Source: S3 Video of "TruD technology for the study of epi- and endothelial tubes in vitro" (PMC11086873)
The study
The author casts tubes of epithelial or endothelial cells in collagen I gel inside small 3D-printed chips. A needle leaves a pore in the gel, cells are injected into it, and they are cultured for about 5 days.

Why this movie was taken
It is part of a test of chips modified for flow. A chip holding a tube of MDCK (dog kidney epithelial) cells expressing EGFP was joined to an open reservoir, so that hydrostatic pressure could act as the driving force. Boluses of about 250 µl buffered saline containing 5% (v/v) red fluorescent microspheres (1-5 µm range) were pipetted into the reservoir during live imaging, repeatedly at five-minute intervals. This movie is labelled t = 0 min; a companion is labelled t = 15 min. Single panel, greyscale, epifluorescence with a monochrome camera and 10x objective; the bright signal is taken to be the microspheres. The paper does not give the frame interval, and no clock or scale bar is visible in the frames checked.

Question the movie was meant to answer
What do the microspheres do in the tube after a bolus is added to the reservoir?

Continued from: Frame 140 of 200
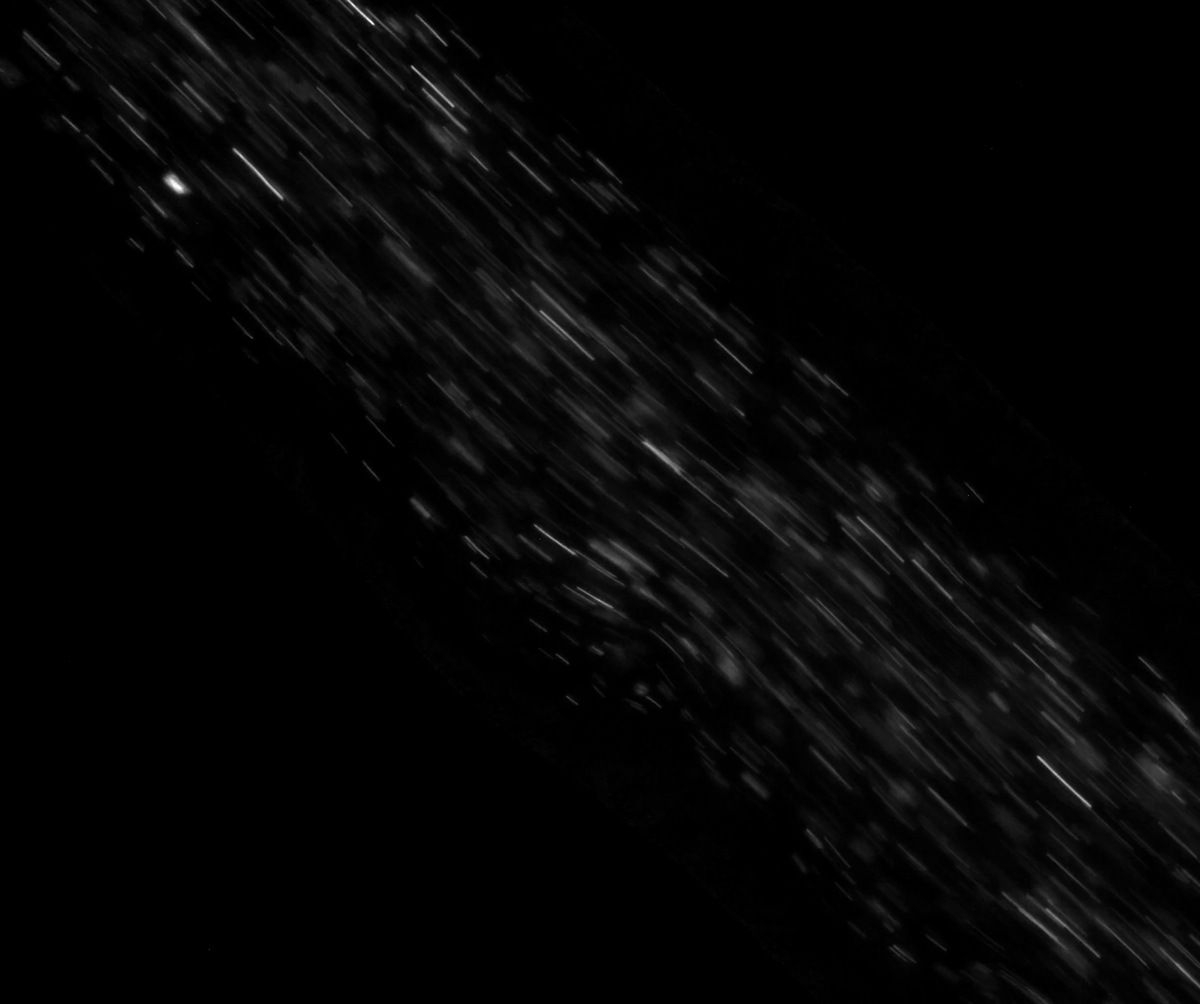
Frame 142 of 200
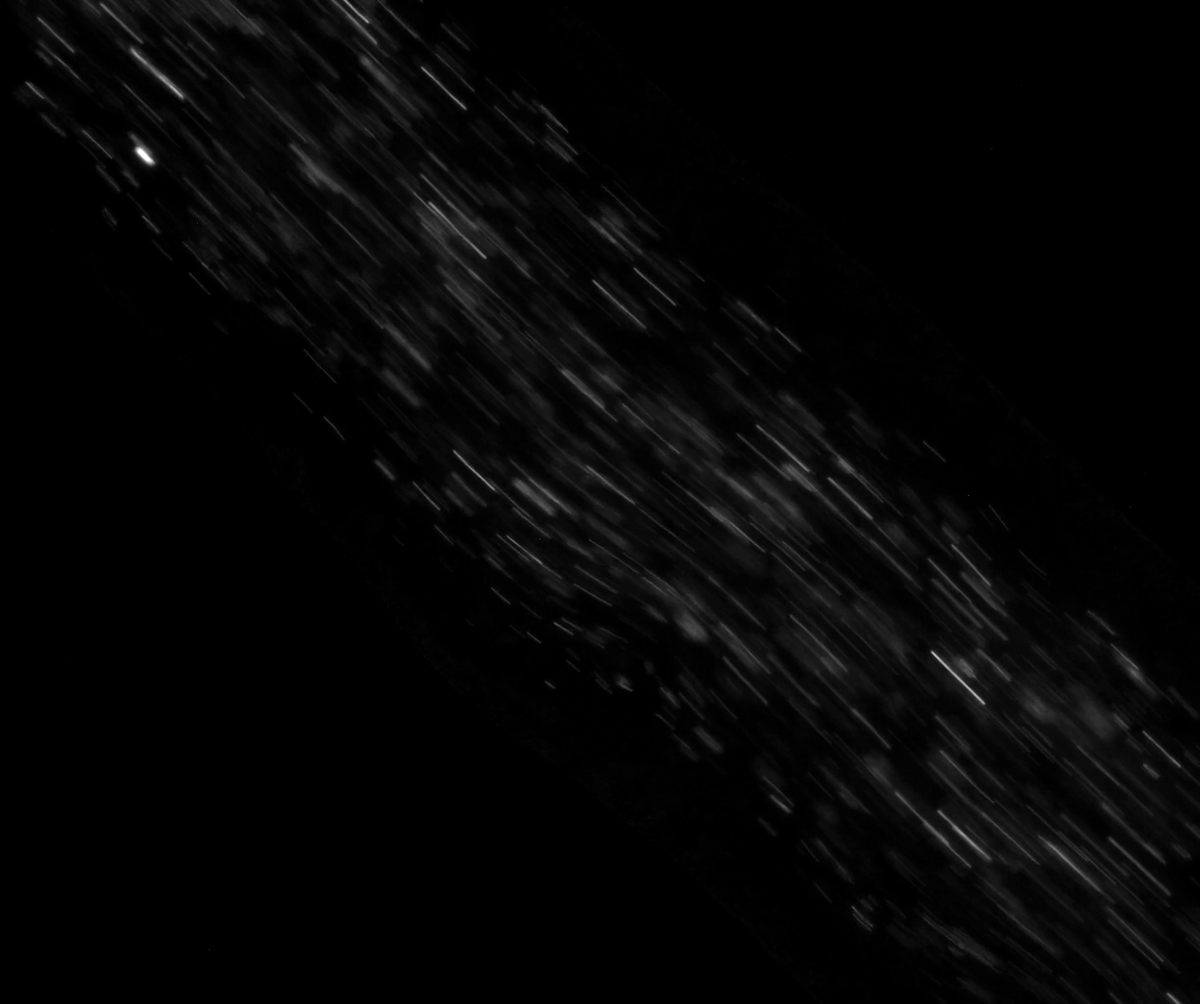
The tubule keeps conducting the bolus at an almost constant rate, so the pressure head still shows no measurable decline over this short interval. A fast, sharp bead upstream of the bend and another downstream advance by similar, nearly equal steps. They may lie at different depths, so this match cannot show that the lumen is equally wide at both sites.

Downstream, the sharp bead has now overtaken the bright hazy bead or clump nearer the wall, directly showing how laminar layers spread the bolus. Along the opposite wall, an outlying bead covers roughly a third of the fast beads' distance, so drag slows fluid on both sides, as expected of flow between stationary walls.

The near-wall bead beyond the bulge now keeps even steps, so its earlier slight acceleration was probably local or a change in depth. In the recess, the lagging dot and the outermost bead both creep downstream; neither visibly adheres or enters the gel.

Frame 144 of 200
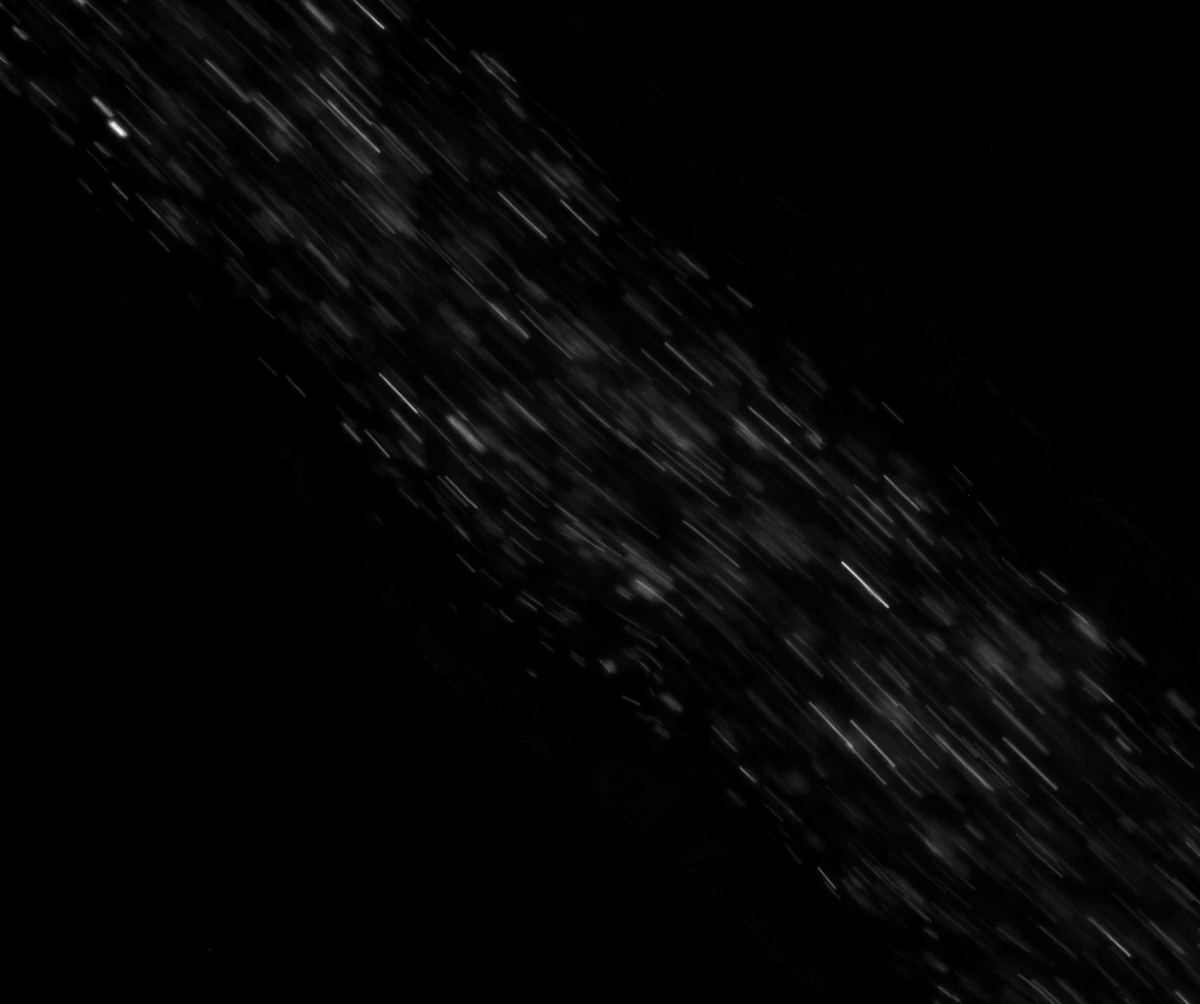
The tubule remains perfused, and this bolus shows how steeply fluid speed varies across its lumen. A sharp central bead travels about six times as far per frame as the outermost dot in the recess, which still creeps downstream. Next to the wall beyond the bulge, a dimmer bead touching the bright hazy one pulls ahead until a gap opens, probably because it lies slightly deeper in the stream. Such a gradient would exert shear on the epithelium, weakest where the recess shelters it.

Fast beads in several lanes trace slightly shorter paths after the first frame, and some take steps up to about 10% smaller. Because separate lanes change together, local widening is an unlikely cause; a small pressure dip or uneven frame timing would fit better. Slow wall beads show no matching decrease, though their steps are too short to measure so finely, so this is not evidence of sustained head loss. No bead visibly enters the gel.

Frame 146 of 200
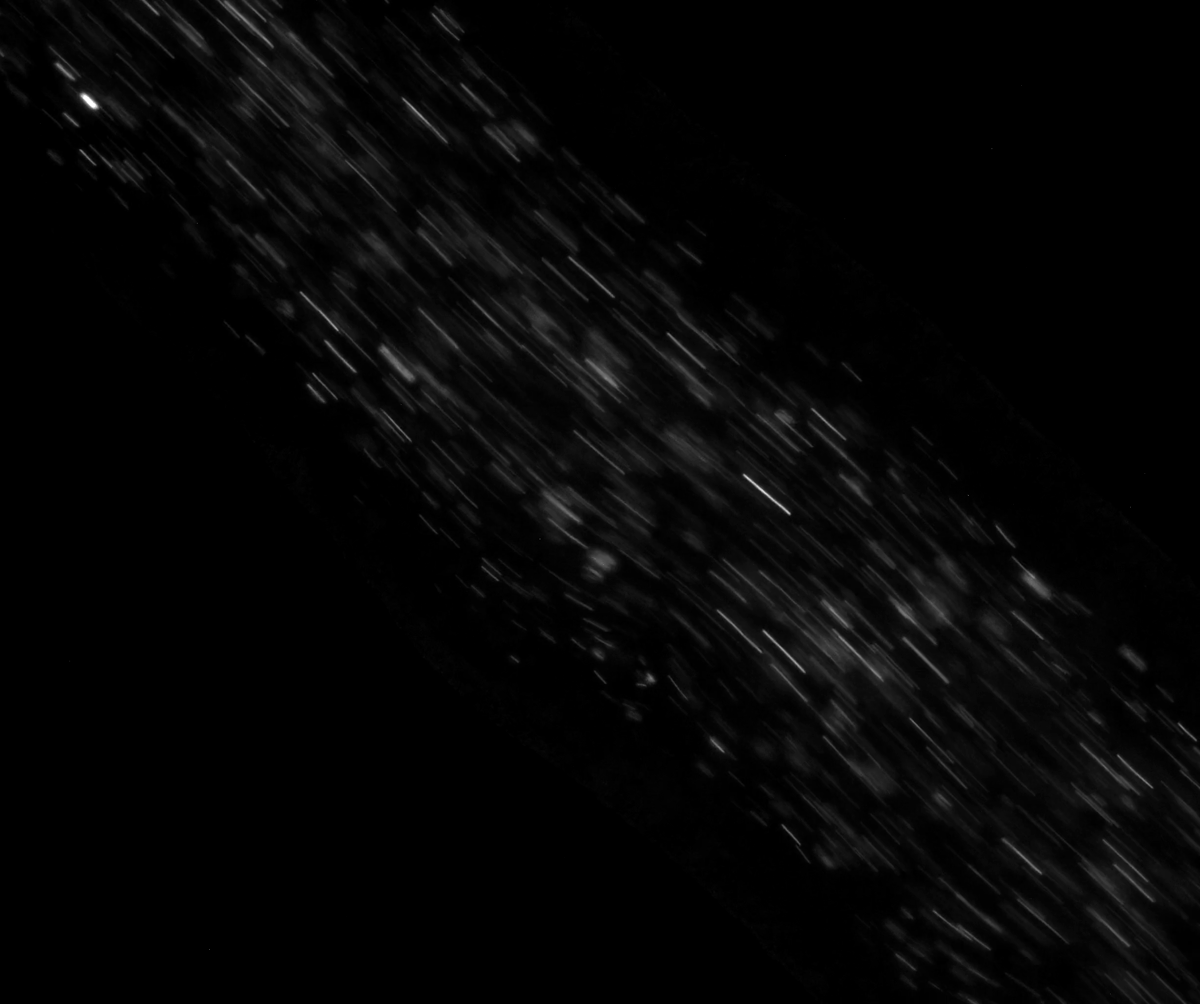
The tubule is still perfused at nearly constant speed, and the bulge in its wall steers fluid well out into the lumen. The bright, sharp bead travelling mid-stream turns several degrees as it comes abreast of the bulge, as expected if an obstruction diverts neighbouring laminar layers too. Several fast beads keep their steps within about 5%, so the small dip noted before did not develop into loss of head.

The stream keeps spreading the bolus. A hazy clump rounding the bulge falls behind the group just ahead of it and a gap opens between them. It probably sits in slower fluid nearer the wall.

In the recess, two dots creep downstream evenly, while one between them roughly halves its step and sharpens. Because its neighbours do not slow, the cause is local: probably a shift in depth or a brush against the cells, though overlapping beads could mislead. It has not stopped, so adhesion is not shown.

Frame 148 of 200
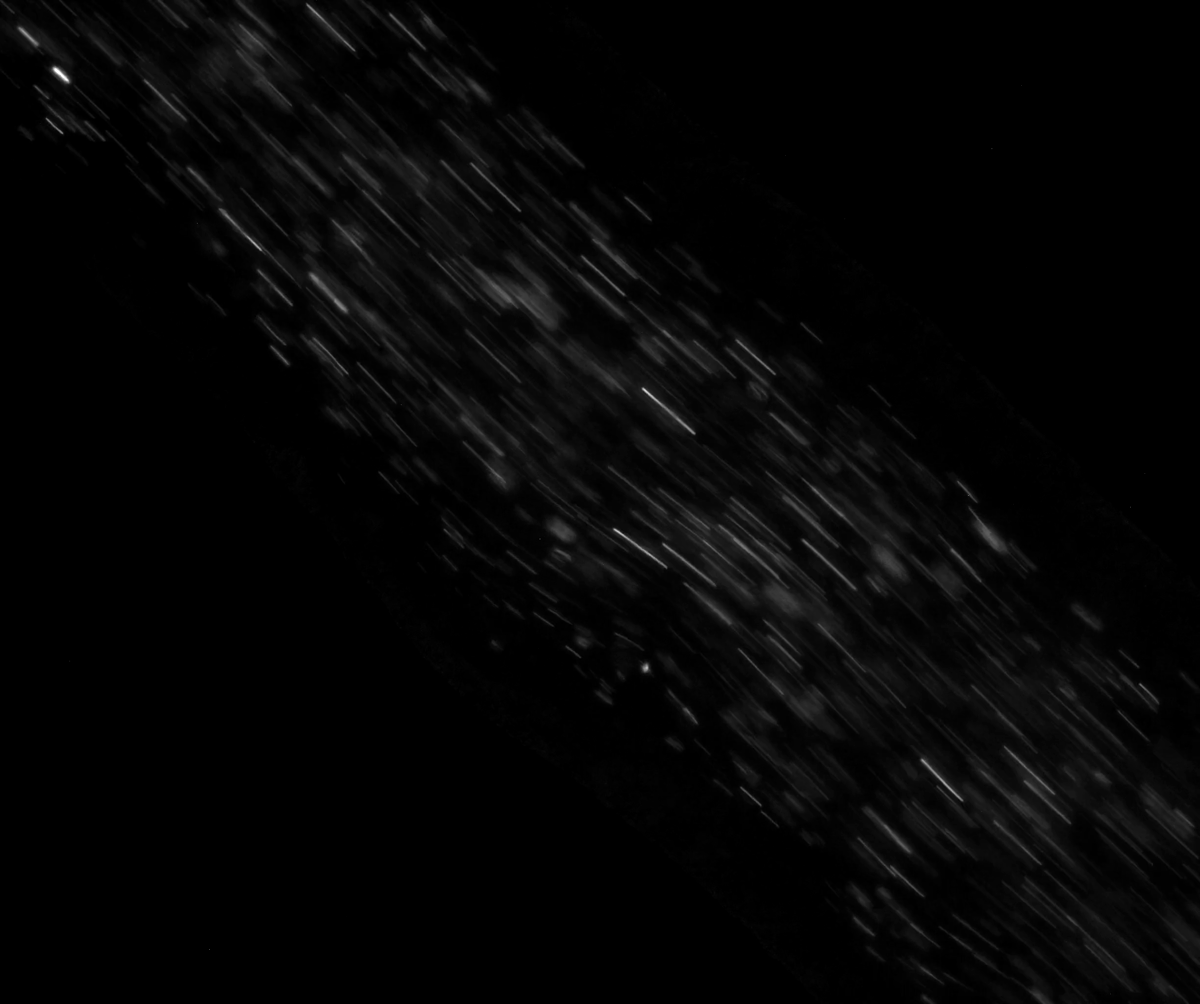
The tubule stays perfused, and its fluid now runs slightly faster. Sharp beads upstream of, abreast of and downstream of the bulge lengthen their streaks and take second steps roughly 5–10% longer. Separate lanes share the change, so it mirrors the small dip noted around frame 144. That fits minor wobble in pressure or frame timing better than a drifting reservoir head.

Two fast beads passing beside the bulge swing through nearly 10° as they draw level with it, and one gains about 10% in step. Narrowing may add to the shared speed-up, but these steps cannot separate the two.

In the recess, the bead that had halved its step slows further, to about a tenth of a mid-stream bead's pace, although the outermost dot keeps moving at roughly twice its speed. Such a local lag favours drag close to the wall or brief contact with the epithelium; it still creeps, so adhesion is not shown.

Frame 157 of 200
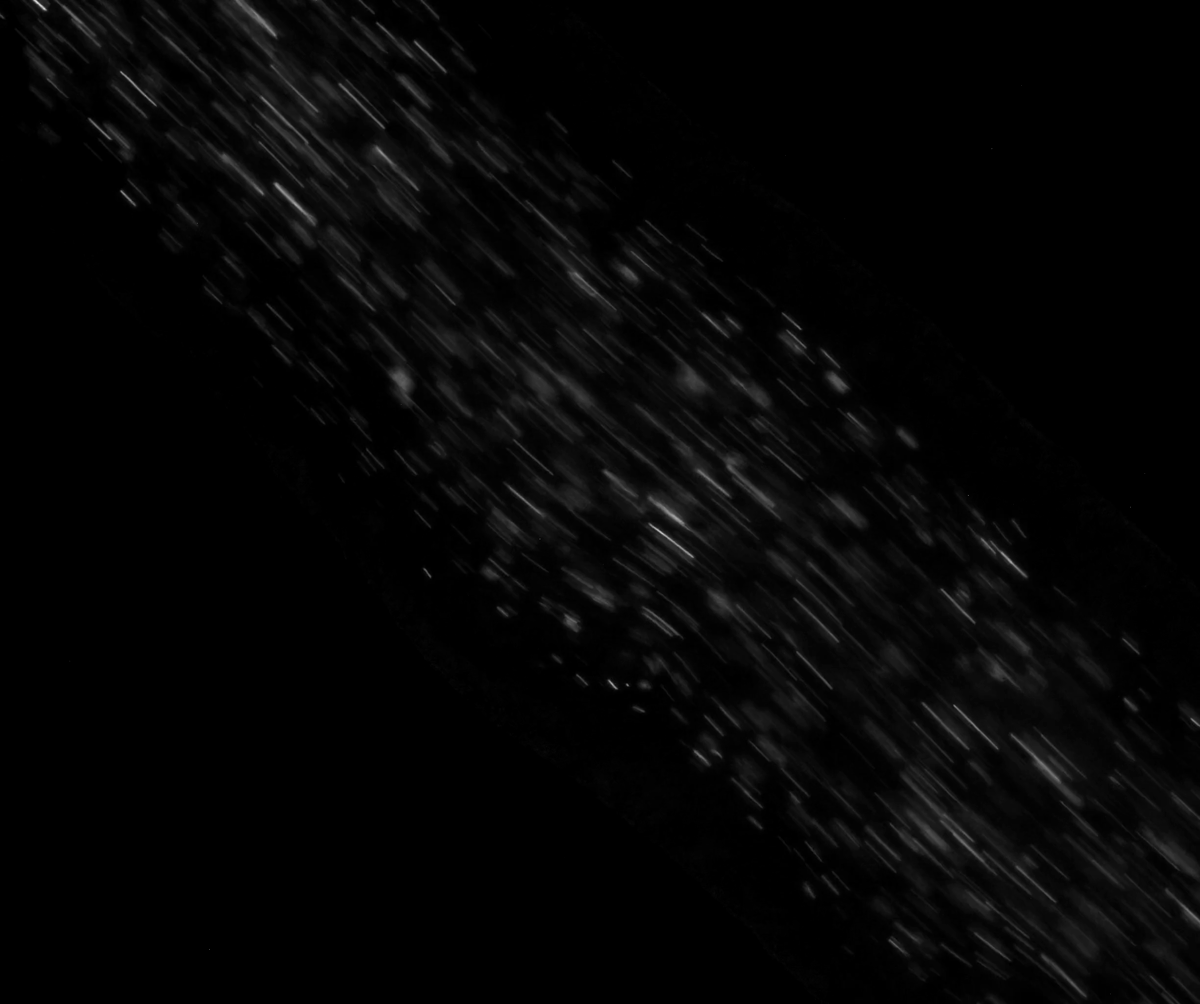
The tubule remains in steady throughflow, and the slight speed-up around frame 148 was not the start of a trend. The bright mid-stream bead crosses from abreast of the bulge almost out of view in near-even steps, so the pressure head nearly holds over this stretch. Steps and streak lengths in fast and slow lanes wobble by about 10%, with steps tending to recur about every three frames, while total bead light hardly changes. An exposure change would alter that light, so the flow itself probably pulses slightly, perhaps through vibration or a small oscillation of the reservoir.

Laminar flow keeps stretching the bolus: a hazy clump that started just beyond the bulge covers little more than a third of the mid-stream bead's distance, also steadily, probably in slower fluid nearer the epithelium.

In the recess, the nearly halted dot is lost to reliable tracking, but no bright dot remains at its former position, so lasting attachment is unlikely. A bright pair emerging nearby drifts downstream at roughly a quarter of mid-stream speed, showing that this pocket still exchanges fluid with the main stream. No bead visibly enters the gel.

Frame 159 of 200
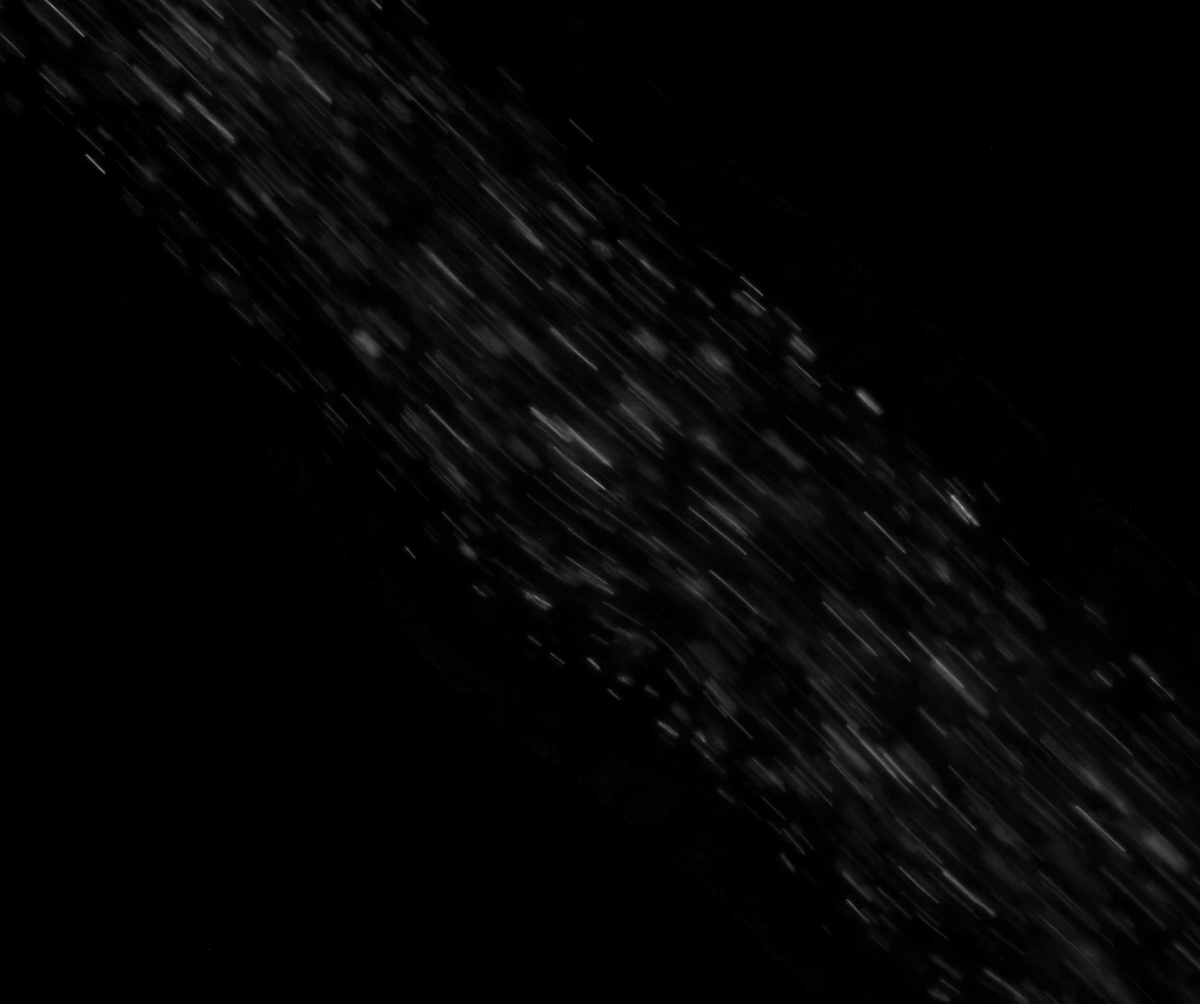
The tubule's flow speeds up briefly. In the second step, beads in mid-stream, downstream of the bulge and along both walls all travel roughly 10–20% farther than in the first. Fast and slow layers gain together, and fast beads' streaks also lengthen in the last frame while total bead light is unchanged. An uneven frame interval would lengthen steps but not streaks, so the whole stream has probably accelerated. Similar shared gains have recurred about every three frames since about frame 140, which fits a small regular pulsation of the driving pressure better than a sustained rise in head.

In the recess, the pair keeps drifting downstream at about a quarter of mid-stream speed. One small dot there barely moves before a hazier bead overlaps it, so brief wall contact remains possible, but adhesion is not shown. No bead visibly enters the gel.

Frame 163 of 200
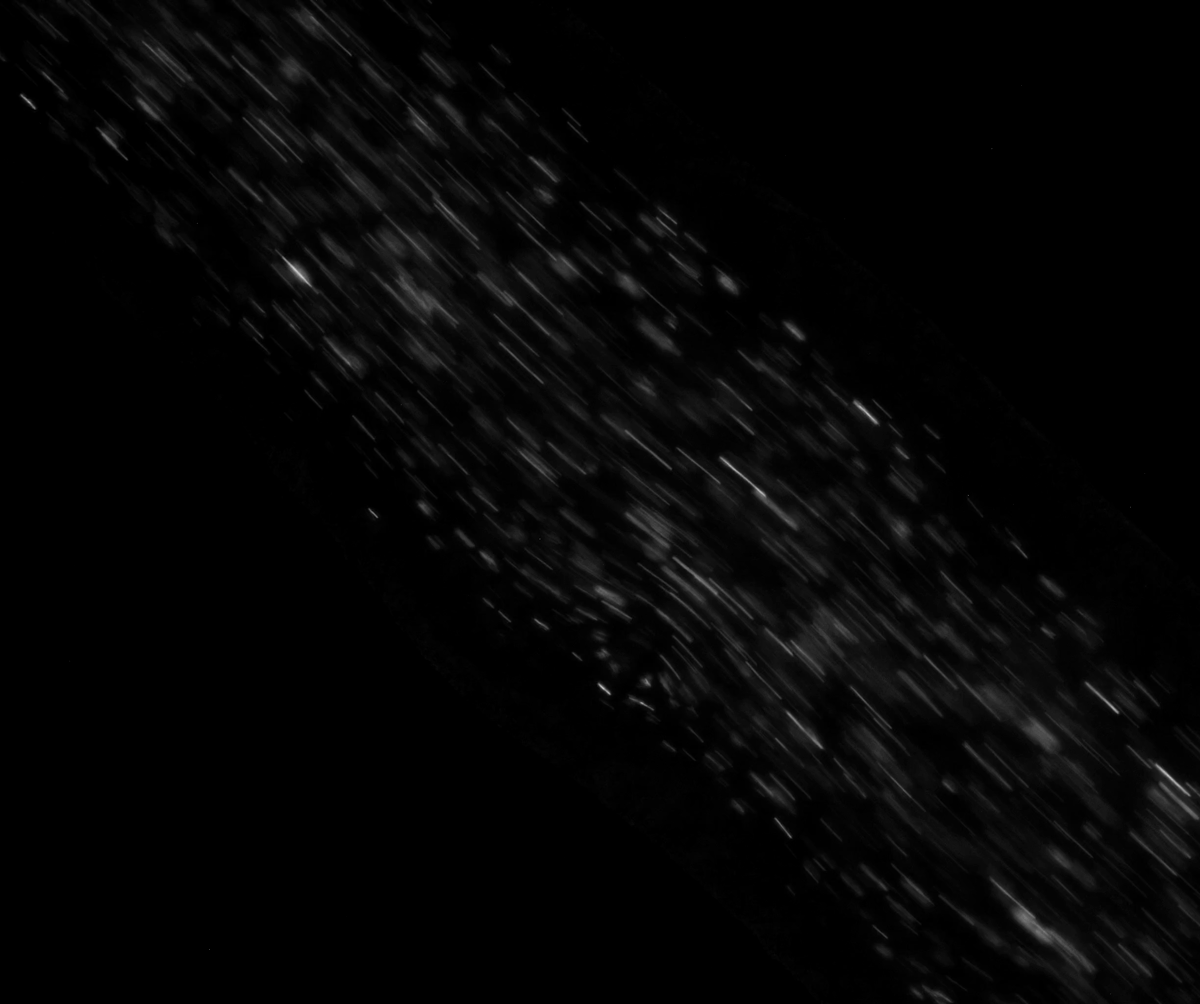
The tubule remains in steady one-way perfusion, so the speed-up around frame 159 was probably a brief wobble rather than the start of a rising pressure head. A sharp mid-stream bead takes steps equal to within about 10%, and the two bright beads along the opposite wall advance at roughly 40–50% of its pace with no lasting change.

Flow beside the bulge looks more structured than a simple pocket. The pair followed earlier drifts along the outer edge in near-even steps, just over a quarter of mid-stream speed, while a dot lying closer to the main stream covers only about half the pair's distance. The dot gains slightly as it moves downstream. Drag from an obstruction with fluid passing on both sides would explain this, so "recess" may be the wrong word; the inner dot could instead lie nearer the lumen's floor or roof. A cell clump or gel fold is possible, but neither is resolved. No bead visibly stays attached or enters the gel.

